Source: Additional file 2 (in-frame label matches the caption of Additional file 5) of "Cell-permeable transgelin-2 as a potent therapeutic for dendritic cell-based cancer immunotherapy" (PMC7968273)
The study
The authors use dendritic cells grown from mouse bone marrow, with or without the gene for the actin-binding protein transgelin-2 (Tagln2), to test what this protein does in dendritic cell shape, migration and T cell priming.

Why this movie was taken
It is one of four movies comparing wild-type and knockout cells, with and without the chemokine CCL19 (200 ng/mL). Cells were seeded on fibronectin-coated plastic for 10 min, then filmed at 37 °C on an EVOS microscope. The image is a single greyscale, unstained view with no fluorescent marker. The methods give one image every 10 s for up to 1 h; the printed clock runs from 00:00:00 to 00:59:50. No scale bar is visible.

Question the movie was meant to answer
How do dendritic cells lacking transgelin-2 behave on fibronectin with CCL19, in spreading, membrane extensions and cell body movement?

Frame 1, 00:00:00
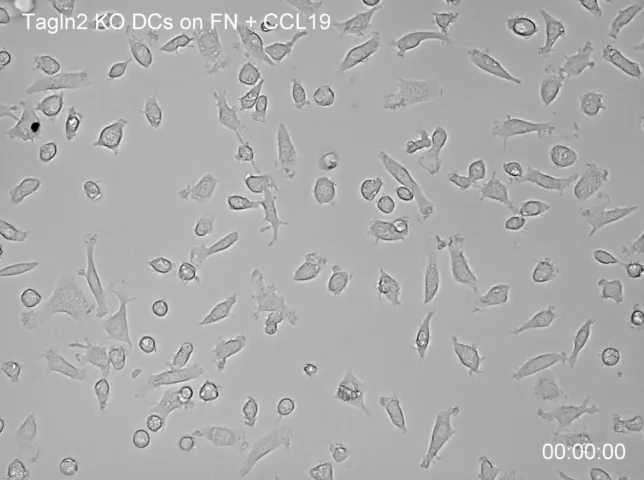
These are mouse bone marrow-derived dendritic cells, which the label says lack transgelin-2, settling on fibronectin with CCL19. A dendritic cell grips fibronectin through integrins, pushes its membrane forward by Arp2/3-driven actin polymerisation and pulls its rear in with myosin II. CCL19 acts through CCR7, the receptor that guides mature dendritic cells to lymph nodes; if it is mixed evenly into the medium, as seems likely, it should stimulate motility without giving a direction. In other cells transgelin-2 binds and stabilises actin filaments, so the test is whether cells without it can still spread, keep their protrusions and turn them into movement of the cell body.

Adhesion is already well under way but uneven after the 10 min of settling. Some cells are still round with sharp, refractile edges, so they are probably weakly attached; others are spindle-shaped, and a few have flattened into broad, low-contrast sheets. Many elongated cells carry an irregular, ruffled margin at one end, which suggests polarity, and several send out thin, pointed or branched processes. Losing transgelin-2 therefore does not abolish attachment, spreading or protrusion. One frame cannot show which ends are advancing and which are tails failing to retract, and any defect needs the wild-type movie for comparison.

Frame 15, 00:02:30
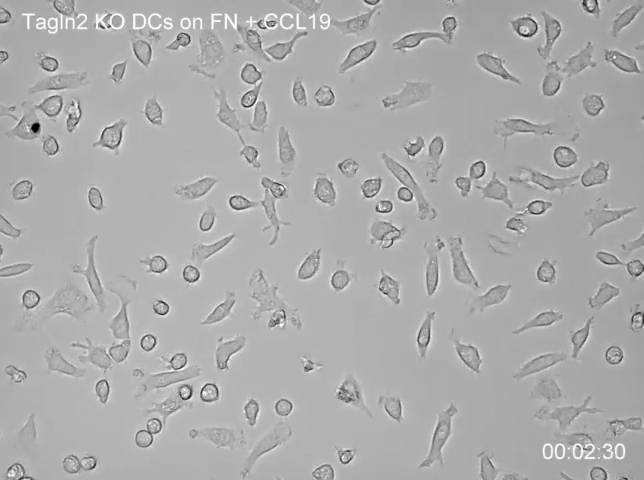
The knockout cells are remodelling their edges within tens of seconds, while most cell bodies stay within about a cell length of where they began. Actin assembly and membrane retraction therefore still work without transgelin-2, but so far yield little net travel. One oval cell in the middle of the field draws in its ruffled end and becomes smooth, whereas a small, compact cell stays round until about 2 min and then puts out several pointed processes. Near the right side, an elongated cell keeps the thin sheet it already had beyond one end, probably an Arp2/3-driven lamellipodium, without its body following.

Attachment is also continuing: a blurred, loosely held cell shifts sideways, comes into focus and shows a spiky margin, consistent with new integrin contacts. Protrusions show no shared direction, which fits uniform CCL19. Protrusions that fail to grip, or rears that fail to release, could both explain the poor advance, but 2.5 min is too short to call it a defect.

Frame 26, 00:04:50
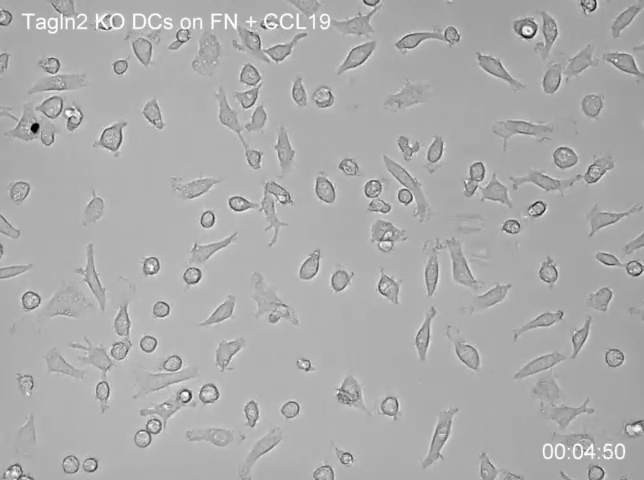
The knockout cells keep cycling between extension and retraction, and several protrusions now fail to last. Near the right side, a cell with a process draws it in between about 4 and 5 min and becomes compact, after its ruffled neighbour has already rounded by 3:20. A small cell below the centre also loses its pointed processes. The elongated cell's thin sheet, by contrast, persists with a smoother edge, but its body still does not follow. The recoil of the other processes needs contractile force, probably from myosin II, so retraction is not globally blocked; weak integrin grip or unstable actin could leave protrusions short-lived.

The opposite change continues alongside: an oval cell on the left flattens, becoming paler with a pointed tip, while a broad cell on the right narrows and ruffles at one end. This suggests continued spreading and polarisation without transgelin-2. Most bodies still stay nearly in place. The blurred shapes passing between them are probably unattached cells or debris carried by fluid, and do not count as migration.

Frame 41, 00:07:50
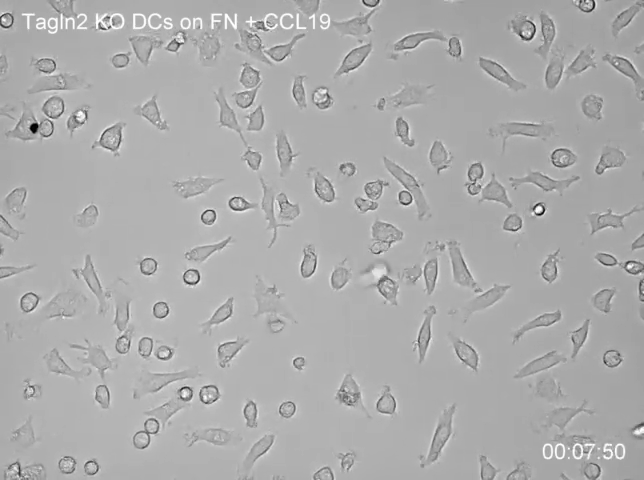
The knockout cells are still converting loose attachments into spread contacts, and this outpaces travel. A compact cell lying over a branched, elongated neighbour left of centre rounds up by about 6:10–6:50, then by 7:30 has slipped off and flattened beside it with a broad margin. Such fast spreading suggests new integrin contacts with fibronectin backed by actin assembly, so transgelin-2 is not essential for either. Above the centre, a lobed cell contracts into a compact body and then elongates, shifting less than a cell length, while its oval neighbour grows a ruffled lower end and widens. On the far left, a round cell becomes longer and paler.

Retraction continues too: a pointed oval cell on the left shortens and rounds, and a long spindle below it loses part of its upper process. Many small cells stay round, perhaps poorly adherent or less mature. Most bodies still barely advance, so shape change and displacement remain poorly coupled; only the wild-type movie can show whether that reflects the missing protein.

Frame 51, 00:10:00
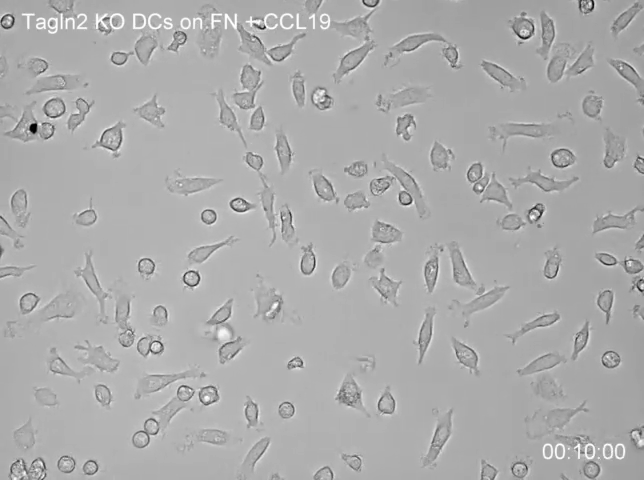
The knockout cells are now turning early spreading into polarised shapes, still with little advance of the cell body. The cell that had flattened beside its branched neighbour keeps its broad margin until about 8:30, then narrows from 9:00 into a spindle with a ruffled lower end. Its sheet was therefore transient, and contractile force, probably from myosin II, can reshape the cell without transgelin-2.

New spreading continues close by: a small lobed cell near the centre opens into a spiky, then broader shape, and the compact cell below a larger neighbour separates and flattens into a pale disc by 10:00. On the right, a long cell extends a thin, ruffled lamella from one end while its opposite end stays put, suggesting that actin pushes forward but rear adhesions hold.

A bright, irregular cell shifts over a flattened cell left of centre, probably poorly attached rather than crawling on fibronectin. Several round cells remain unspread, so adhesion is still uneven.

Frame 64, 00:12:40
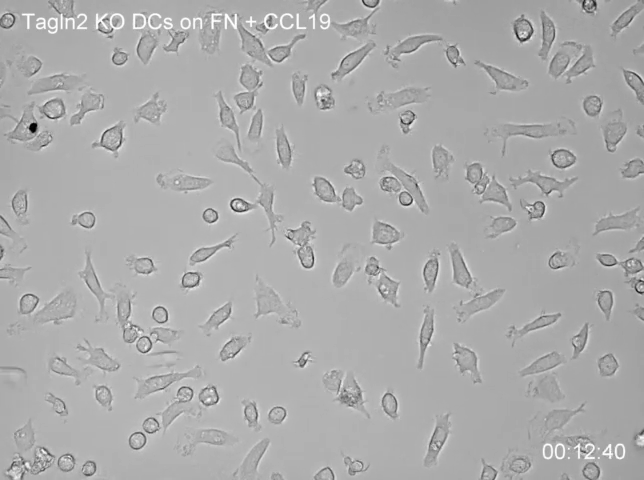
Some knockout cells now turn polarity into real, short-range displacement, so the earlier picture of bodies staying in place needs softening. Left of centre, a small cell above its branched neighbour becomes lobed by 10:50, opens a fan-shaped front and advances about a cell length away by 12:40. A thin tail still links it to the neighbour, suggesting that protrusion and traction work while the rear releases slowly. Just below, a narrow cell shortens, shifts toward an oval cell and broadens against it.

Spreading can also be fast. A blurred cell beside the triangular cell below centre comes into focus by 10:50, is compact and tailed at 11:50, and is flat and pale by 12:20, consistent with rapid integrin engagement and actin assembly without transgelin-2. Nearby, another oval cell extends a thin sheet while its body barely moves. Most cells still remain near their starting positions, so effective coupling of protrusion to travel is possible but uncommon.

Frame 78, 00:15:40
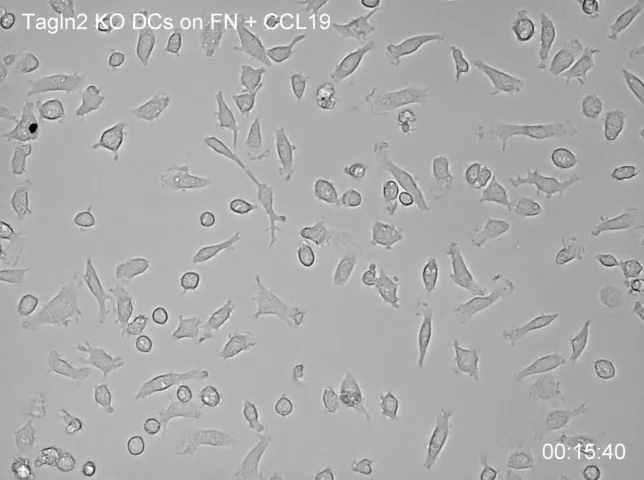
Travel remains a minority outcome in these knockout cells. The clearest mover is a small cell beside the cluster left of centre. It pushes a thin front toward a spindle-shaped neighbour, then brings its body along and reaches that cell by about 15:10, covering roughly a cell length. Protrusion, traction and rear release can therefore be coordinated without transgelin-2. The tethered cell above its branched neighbour, by contrast, loses its fan and narrows into a spindle, advancing only slightly with its tail still attached, which suggests the tail is limiting it.

Other protrusions separate from body movement. The oval cell near the centre keeps a thin, shifting sheet while its body barely moves, and the recently flattened sheet beside the triangular cell gathers into a compact ruffle. Several spiky cells, including one at the lower right, become rounder, probably through contraction and weakened adhesion. A lobed cell separates from its compact partner by 14:10 and spreads; the partner does not.

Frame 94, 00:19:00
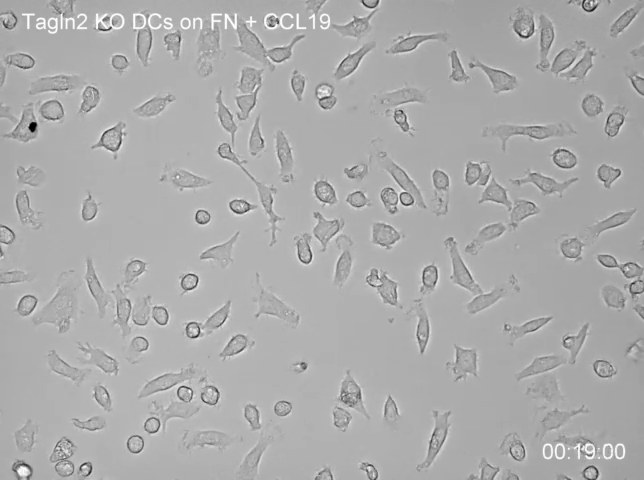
The knockout cells are still switching between spread and contracted states, with little net travel. The tethered cell left of centre loses ground: its leading end draws back into a rounded head, while the thin tail keeps it joined to its branched neighbour. This strengthens the idea that poor rear release limits it. A nearby spindle starts a sheet from its flank by 17:20 and becomes triangular, so it has probably gained a competing front.

At the lower left, a spread cell contracts by 17:20 and is round by 18:20, whereas a neighbouring round cell flattens, so adhesion remains reversible in both directions.

A few cells do move. An oval cell near the right edge becomes lobed and shifts about a cell length, and a small cell slides around the base of a larger one below centre. The oval cell whose sheet ran ahead of a nearly static body now edges after it, so that protrusion has probably gained some traction.

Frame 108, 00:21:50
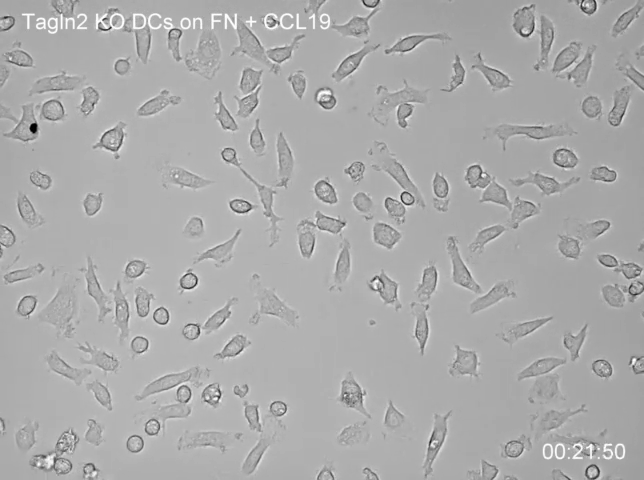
The knockout cells are still exchanging contraction for spreading, and contraction now sometimes comes with a new front. On the right, a long spindle draws in one end while its body becomes oval and a broad, thin sheet opens at the other, over or beside a rounder cell. Its rear has therefore released, and actin-driven protrusion and contractility can be coordinated without transgelin-2, over less than a cell length.

Near the centre, a lobed cell loses its pointed corners by about 20:20 and becomes a compact block, while its oval neighbour grows a ruffled end toward it; contact or chance could explain that direction. To the left, a small round cell stays round until 19:20, is flattening by 20:00 and is pale by 20:50, another rapid adhesion. A compact cell below the granular one also flattens, whereas a pale, lobed cell at the far left rounds up.

The tethered cell remains joined to its neighbour and gains no ground, consistent with its tail still restraining it.

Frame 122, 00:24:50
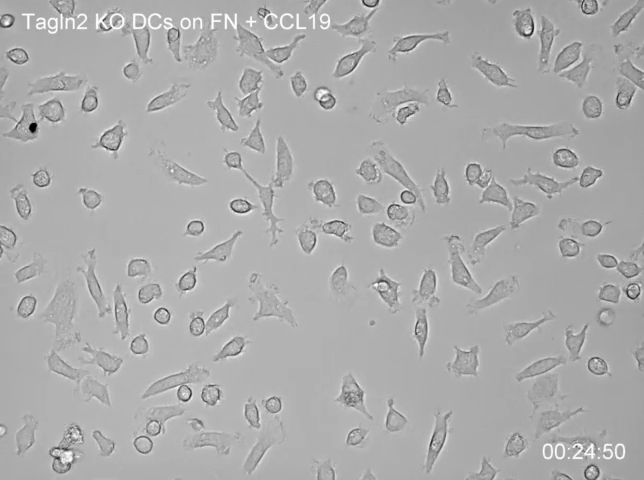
The knockout cells are still cycling their edges, and a few complete a short crawl. Near the top right of centre, a small cell stretches into a thin spindle by about 23:20, then pulls in its rear and is compact by 24:20, shifted less than a cell length. Rear release, probably myosin-driven, can therefore follow extension without transgelin-2.

Beside the large elongated cell at the centre, a small spiky cell opens a ruffled margin by 24:20 and comes up against it, consistent with new integrin contacts. The nearby block-shaped cell narrows, reaches a thin process over its oval neighbour by 23:20 and then shortens it, advancing little. Below, a spindle shortens to an oval by about 22:50 and becomes paler.

Other fronts do not carry the body: the broad sheet on the right has partly collapsed around a rounding body, so that earlier front was short-lived. The tethered cell's head becomes angular and edges back toward its neighbour, still joined by its tail.

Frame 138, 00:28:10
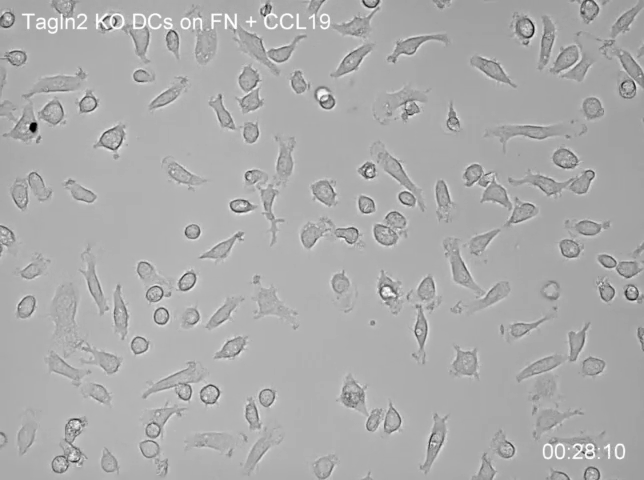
Opposing forces on poorly released adhesions now decide which knockout cells move forward. The tethered cell left of centre keeps its position until about 26:30, then its head recoils along the tail and lies almost against its branched neighbour by 28:10. This suggests the front lost its grip while the tail stayed anchored and under tension, which supports the earlier idea of restraint; the neighbour could also be pulling.

Contraction also draws in the pointed tip of the triangular cell above it. The spiky cell beside the large elongated one loses its ruffled margin and shrinks, so its new contacts were brief.

Two cells do advance about a cell length. Near the top right of centre, a small cell broadens at its lower end and its body follows, leaving a long thin process behind. Below centre, a small cell crosses to a tapered neighbour by about 27:30. Traction therefore works without transgelin-2, but rear release looks uneven; whether that is abnormal needs the wild-type movie.

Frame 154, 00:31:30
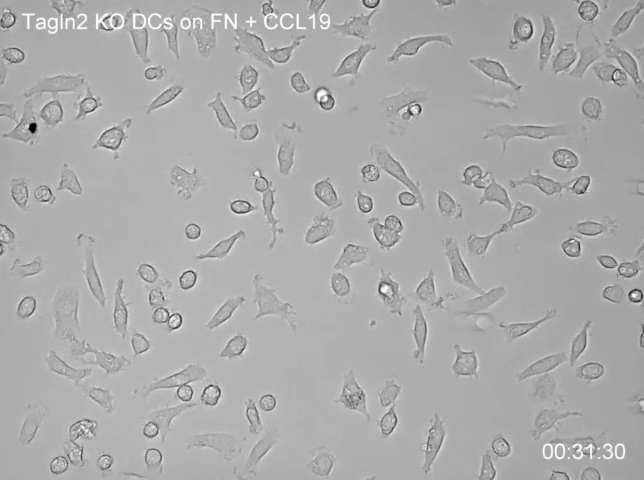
Adhesion, more than protrusion, now seems to limit some knockout cells. The small cell near the top right of centre, which had crawled trailing a long process, shortens into a spindle by 29:10 and by 29:20 is blurred and displaced. It has lifted off the surface, presumably by losing its integrin contacts, and then floats to and fro as a blurred spindle for the rest of the interval without gripping again.

Others still crawl. The small cell that reached its tapered neighbour below centre slides along it past the pointed tip and opens a spiky margin there by 31:30. Near the centre, a lobed cell leaves its partner, moves about a cell length and flattens, so protrusion, traction and release can combine without transgelin-2.

Polarity stays unstable. A spindle left of centre becomes star-shaped from about 29:10, suggesting competing fronts, and the tethered cell rounds up against its branched neighbour, completing its recoil. On the far right, a compact cell flattens between 30:50 and 31:30, so rapid spreading persists even half an hour in.

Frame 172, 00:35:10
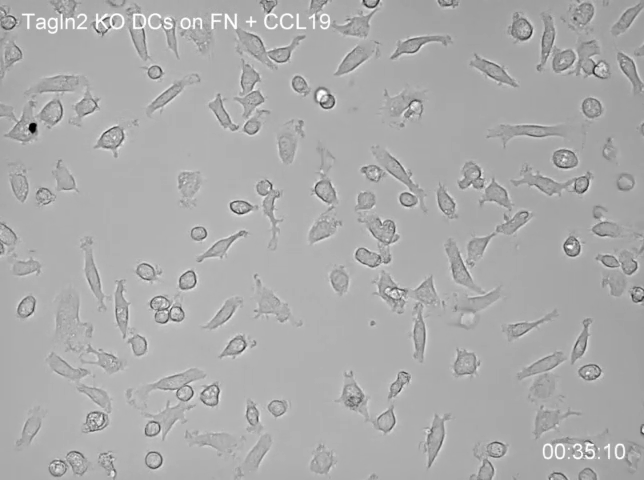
Some knockout cells now bring body and rear after a polarised front, though most still travel less than a cell length. On the right, an oval cell with a ruffled end shifts about half a length that way, and its sheet shrinks as the body takes its place. Above the centre, a tall cell pulls in its smooth rear and broadens toward its ruffled end. Front traction and contractile rear release, probably driven by myosin II, can therefore work together without transgelin-2.

Other cells only change shape. A spindle at the upper left lengthens from one end while the other holds, and the broad sheet at the upper right collapses into a compact, lobed cell. Near the centre, the recently flattened cell elongates by 33:20, then becomes a compact oval beside its cluster, so its spread state was brief. The small cell past its tapered neighbour narrows and moves slightly farther away.

The detached, blurred spindle drifts from the top right to near the centre by about 33:30–34:00 and is still loose at 35:10, almost six minutes after lifting off, so touching down is not enough for it to grip again. Blurred round cells also appear near the right edge; these too are probably floating or settling, not crawling.

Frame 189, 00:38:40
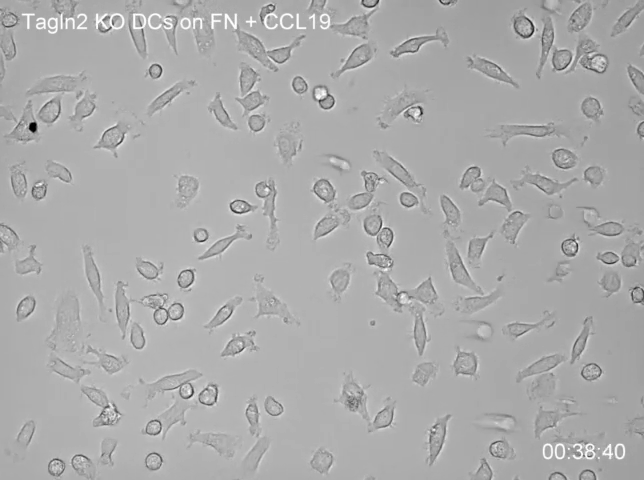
Contact between knockout cells is not a lasting trap, and some now separate and spread. On the right, the compact cell at the tip of its branched neighbour comes free by about 37:00 and flattens into a paler disc. Nearby, a narrow cell breaks its link to a tapered neighbour by 36:30 and becomes a broad block, trading an elongated shape for a wider footprint.

The small cell below the centre that had passed its tapered neighbour opens a sheet at its front from about 36:30, is flat by 37:00 and creeps on in this spread state to the tip of a spindle by 38:40, about a cell length from where it began. Traction and rear release therefore remain possible without transgelin-2, and spreading does not always halt travel, probably because new integrin contacts form ahead of the body.

Polarity is still brief. The tall cell above the centre, which had been advancing toward its ruffled end, now has a spiky margin around most of its edge, so its fronts are probably competing. In a cluster of round cells on the left, one flattens by 38:10 while its partners stay round, so adhesion remains uneven. Most other cells hold their places.

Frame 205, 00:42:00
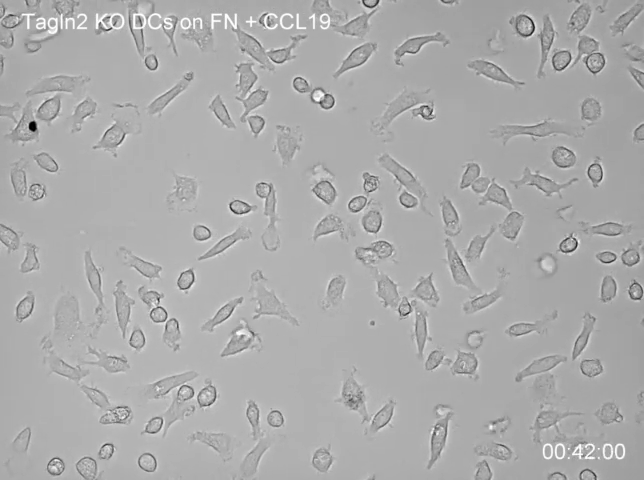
The knockout cells keep alternating between gripping and letting go, with a few short moves and at least one front that leaves its body behind. The small cell below the centre that had flattened at the spindle's tip gathers itself from about 39:50, is a compact oval by 41:30 and lies against its block-shaped neighbour by 42:00. Its spread state was brief, and it can still release and shift less than a cell length without transgelin-2. The disc beside the branched cell on the right likewise narrows into a pointed oval.

New adhesion continues: in the left cluster a round cell leaves its partners and elongates, and a loose cell perched where three cells meet settles between them by 40:20.

On the upper left, another cell spreads a broad, thin sheet, probably through Arp2/3-driven actin growth, while its body stays in place. Near the centre, a loose, blurred object carried by fluid comes to rest against an oval cell by 42:00 and resembles a fan-shaped front, but the oval cell itself stays compact. Protrusion is therefore active, but its coupling to travel remains inconsistent.

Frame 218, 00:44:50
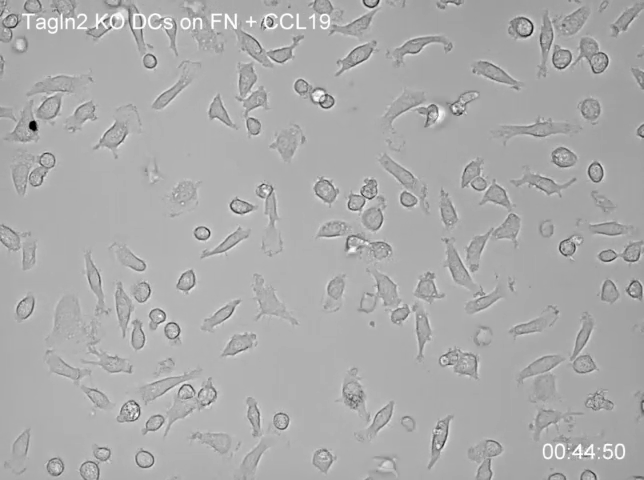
The knockout cells keep switching between adhesion states, and one protrusion now draws some of its body along. On the upper left, the cell with a broad, thin sheet lengthens into it while its rear holds, suggesting that the front has gained traction but the rear has not released. In the left cluster, a flattened cell rounds up by 43:20, probably as contraction overcomes weak adhesion, while its oval neighbour sends out a process. At the far left, a round cell flattens by 43:20 and is compact again by 44:30, so a whole cycle of gripping and release takes about two minutes.

Contacts also re-form. On the right, the tapered cell extends back to its block-shaped neighbour by about 44:00, having lost that link earlier. Near the block-shaped cell below, a small cell shifts less than a cell length, touches it and becomes lobed.

At the lower right, a compact cell becomes lobed by 43:20 and bubbled by 44:50, suggesting blebbing from high contractility or early death; one cell cannot implicate transgelin-2.

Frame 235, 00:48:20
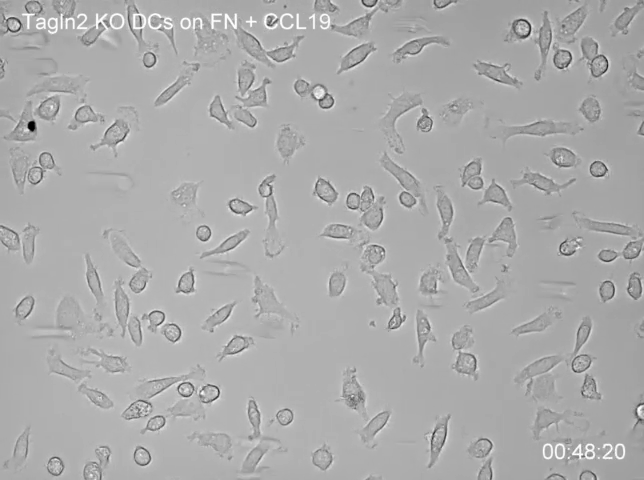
The knockout cells can still spread very quickly late in the hour. Near the top right of centre, an irregular, loosely held cell is a compact oval at 46:40, then thins at its edges and is a pale, flat sheet by 48:20. Less than two minutes suggests integrin engagement coupled to rapid actin assembly, so spreading without transgelin-2 is not uniformly slow. Its smaller neighbour rounds up instead.

Some thin protrusions now fill with cell body. The long, curved cell beside that pair thickens into its faint lower extension, and a spindle to the right of centre lengthens to touch the cell below. The bodies mostly stretch rather than travel, consistent with fronts that hold while rears release poorly.

At the lower right, the bubbled cell regathers by 46:40 and becomes compact and pointed, so reversible, contractility-driven blebbing now seems likelier than early death. The passing streaks are probably loose material carried by fluid.

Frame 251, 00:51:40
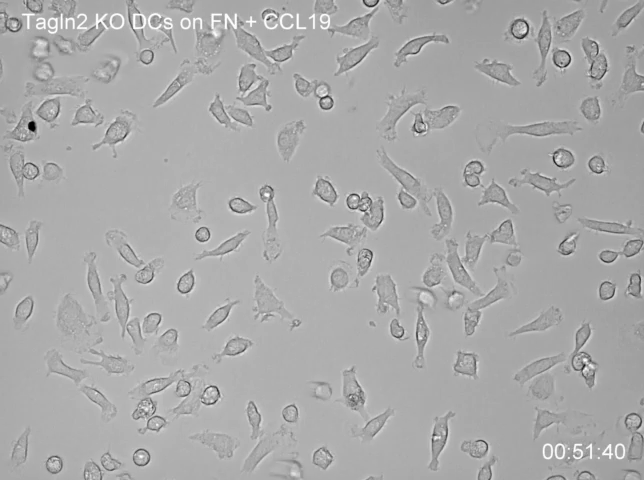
The knockout cells are still turning fresh adhesion into polarised shapes, and sometimes into short movement. Near the top right of centre, the cell that had just flattened elongates and gathers into a firmer-edged oval between about 50:00 and 51:00 and shifts about half a cell length to meet its small, compact neighbour. Its spread state was therefore brief, and contraction, probably driven by myosin II, can follow rapid spreading without transgelin-2.

New spreading continues: at the far left, a small pointed cell parts from its round partner, becomes lobed by 51:00 and is a pale disc at 51:40. In the left cluster, a round cell opens a thin fan from one side by 51:40. Both suggest continuing integrin engagement coupled to actin assembly.

Near the centre, a compact cell above its spread neighbour narrows into an oval and shifts away toward a flattening cell, so contacts still release. At the lower right, a small cell closes on a round one. Most other bodies hold position, so effective travel remains uncommon.

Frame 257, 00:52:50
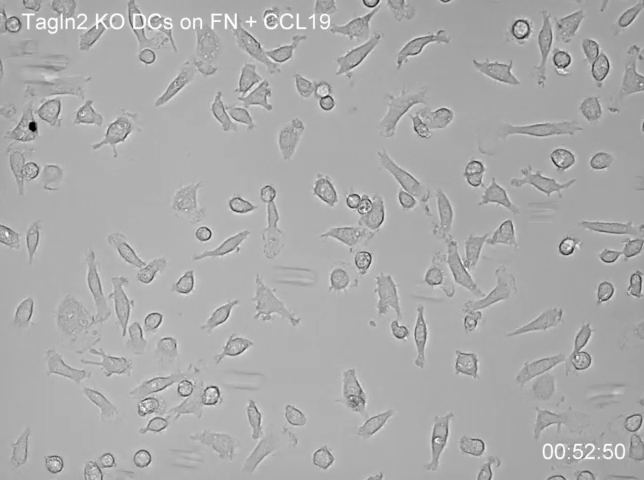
The knockout cells show how weak some adhesions still are: at the lower right, an irregular cell resting against a round cell and its spindle neighbour separates and is gone from them by 52:30. A bright loose object lying farther off at 52:40 could be that cell, which probably had few integrin contacts and was carried away by fluid rather than crawling.

Contraction dominates elsewhere. Near the centre, a tall cell above a spread neighbour becomes round, and at the upper right of centre the oval that had met its compact neighbour shortens while that neighbour broadens. A cell in the cluster right of centre gathers into a round body inside a thin remaining sheet, consistent with contractility, probably driven by myosin II, pulling the body in faster than the edge releases.

Most other cells hold their places, so adhesion stays reversible and net travel small.

